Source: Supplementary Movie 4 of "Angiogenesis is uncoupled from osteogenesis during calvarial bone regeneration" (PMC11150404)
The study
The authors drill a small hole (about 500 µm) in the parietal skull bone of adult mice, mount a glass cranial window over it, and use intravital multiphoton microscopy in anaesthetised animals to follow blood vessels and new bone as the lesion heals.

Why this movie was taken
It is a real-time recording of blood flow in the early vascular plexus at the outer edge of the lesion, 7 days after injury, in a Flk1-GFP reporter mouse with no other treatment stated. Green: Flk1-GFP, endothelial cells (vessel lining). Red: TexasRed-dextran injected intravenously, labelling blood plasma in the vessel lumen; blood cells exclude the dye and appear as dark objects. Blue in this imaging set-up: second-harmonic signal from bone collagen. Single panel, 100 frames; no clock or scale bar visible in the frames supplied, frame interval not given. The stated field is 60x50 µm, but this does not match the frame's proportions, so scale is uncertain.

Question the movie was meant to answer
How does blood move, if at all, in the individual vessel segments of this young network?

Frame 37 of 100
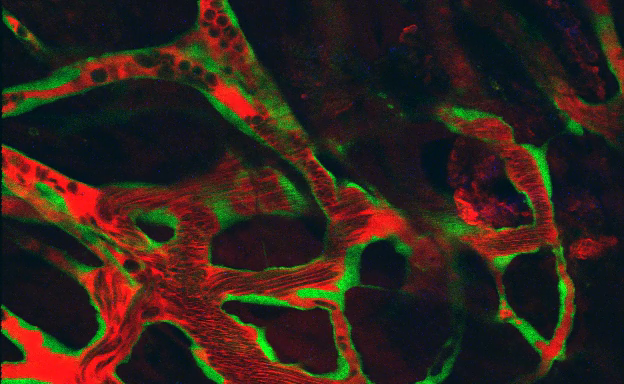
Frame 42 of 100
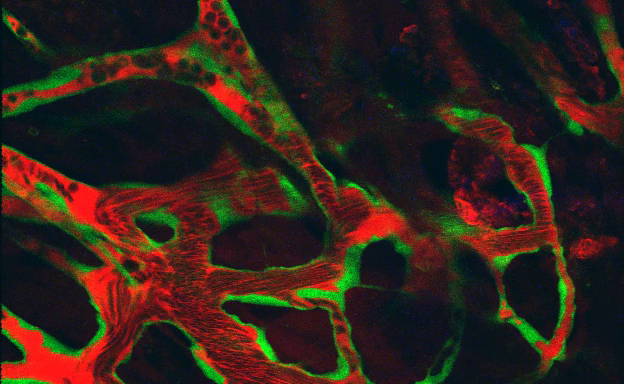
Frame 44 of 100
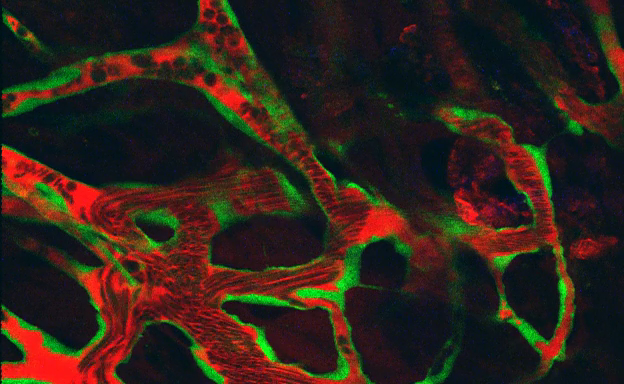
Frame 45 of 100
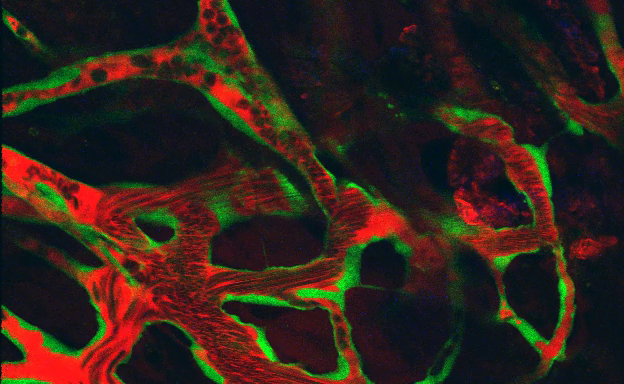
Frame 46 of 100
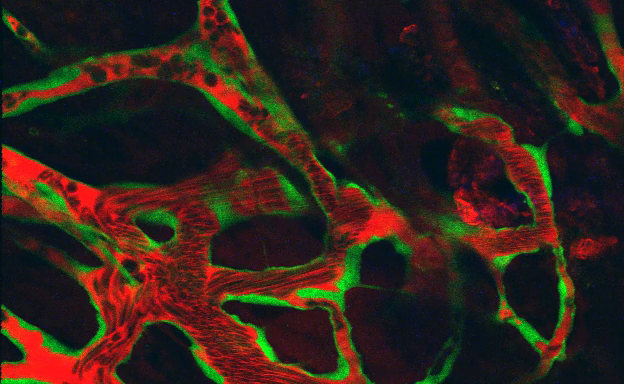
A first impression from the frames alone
A fully open vessel switches from near-arrest to flow and back without changing calibre. Seen: the arm is almost still in frames 9-28, cells advance from about frame 28, cells are exchanged quickly past the fixed cell in about frames 44-69, then the arm creeps and nearly stops by frames 88-100. The Flk1-GFP walls show no visible change in width. Established: small loop segments with nearly equal pressures at both ends are very sensitive to small changes in resistance elsewhere. Inference: segments of this young plexus may be switched on and off by the rest of the network rather than by local constriction, so one snapshot could misclassify a segment as perfused or non-perfused.

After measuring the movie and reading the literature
Flow in one young vessel stops and restarts
In one newly grown vessel of a healing mouse skull, blood flow slowed to a near stop, restarted and slowed again without the wall changing width, while large round blood cells crowded, shifted and wedged in its narrow mouth.

What is missing comes first. This is one complete flow bout, in one arm, in one animal. No test of cause was possible, and the second recording of the same arm does not repeat the sustained bout.

What is seen is solid. Cells in the left arm drift to a halt over the first 20 frames, stand nearly still to about frame 30, move too fast to track at about 40-70, and creep back to near-arrest by about 90-100. Neck activity is 8.9, 22.2 and 9.1 in the still, fast and second still phases, while trunk, right vessel and right loop hardly change. The image does not shift. Green wall-to-wall width differs by 2 % or less between flow and rest in four stretches, where an implanted 5 % dilation is detected. One unrelated stretch drifts slowly, and narrowing out of plane is not excluded.

The first reader inferred control by the network rather than by local constriction. Constriction of the imaged arm is indeed unsupported, but the arm is not free of local obstruction. At the one onset, a large dark body creeps inward, small cells squeeze past, waiting round cells shift and fast flow follows. At the one filmed ending, a round cell moves into a slit, stops and stays put while flow decays. In Movie 3, cells stand in single file in the same mouth and the arm is nearly still. I therefore favour gating by crowded cells in a weakly driven limb, at about 50 %.

Several results count against it. In Movie 3 mouth cells creep 22-24 px without a sustained bout, and mouth and neck activity do not rise together. In Movie 4 the neck still moves in frames 2-7 with the mouth body stationary, and for some 15-20 frames after the last cell seats. Mouth activity leads the neck by about 5 frames, but the mouth is upstream. A pressure change elsewhere, with cells following passively, remains a serious rival (about 35 %). Leukocyte identity is inferred from size.

The paper reports variability between vessels and passively moved trapped cells, appears to draw this arm as non-perfused, and checked that selected velocities stayed constant. I found no switching within one vessel there or in the supplement search. Transient stalls that resume are established in brain capillaries, and models predict zero-flow or oscillating links. This is a new example of a known kind; its use is a caution that a snapshot can misclassify such a limb.

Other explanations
1. Network-level control (first reader's reading): the pressure difference across the arm changes elsewhere and cells follow. About 35 %. For: no calibre change; Movie 3 shows mouth rearrangement without a bout; right-arm activity is higher after the left arm stops (17.0, 22.8, 29.6); the arm is one limb joining a sprout base and a slow return limb. Against: fast segments in view do not change; left and right arms are not reciprocal overall (smoothed r = +0.13); mouth events accompany the onset and filmed ending. Unseen segments and planes untested.
2. Joint cause: a plug change in a near-zero-pressure link. Cannot be separated from 1 or the favoured reading; shares their probability.
3. Calibre change outside the plane or upstream, or a small in-plane change: about 8 %. In-plane changes above about 2 % in step with the bout are not seen in the four tested stretches.
4. Breathing, pulse or anaesthetic depth: about 5 %. The bout is confined to one arm; no physiological recording exists.
5. Drift, focus or edit: under 2 %.

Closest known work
Nearest opened: PMC12340613 (passages). Two-photon recording of transient stalls and resumed flow in single mouse cortical capillaries; says stalls can last minutes and recur in the same capillaries; cites neutrophil jams. Same: one segment stops and restarts. Differs: mature brain. Left as new: one example in an early plexus of healing bone, with walls labelled and constant in width, and mouth cells visible.
PMC8962364 (opened, passages): introduces leukocyte plugging as a cause of stalls; pericyte-depleted brain.
PMC9270315 (opened, passages): model of a redundant link with a zero-flow state and oscillations; closest to the network reading; theory.
PMC6045577 (opened, passages): wounded mouse cornea, perfusion and pruning; no start-stop flow in the passages seen.
PMC11150404 (source, opened): same network; variable flow between vessels and passively moved cells, not switching.
Not opened: PMC6750893, PMC8220266 (search results only). PMC6501506 tried, not available.

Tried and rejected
- Red+green width: suggested dilation; discounted in favour of the green-only measure with an implanted control.
- Block-matching speed: aliased in the bout; no speed or direction is claimed for the fast phase.
- First back-tracking of the wedging cell merged with neighbours; a check repeated it and it holds back to frame 58 (score 0.65-0.98). Its origin in the waiting string is not claimed.
- Left/right alternation: not supported overall (r = +0.13).
- Mouth rearrangement as sufficient cause: rejected by Movie 3.
- Tests that cannot be run here: leukocyte identity, pressure, breathing or ECG phase, 3D calibre, real speed, more animals.
- A check stopped with a format error after its widths were printed; two paths in a check were misplaced and were redrawn in a check.

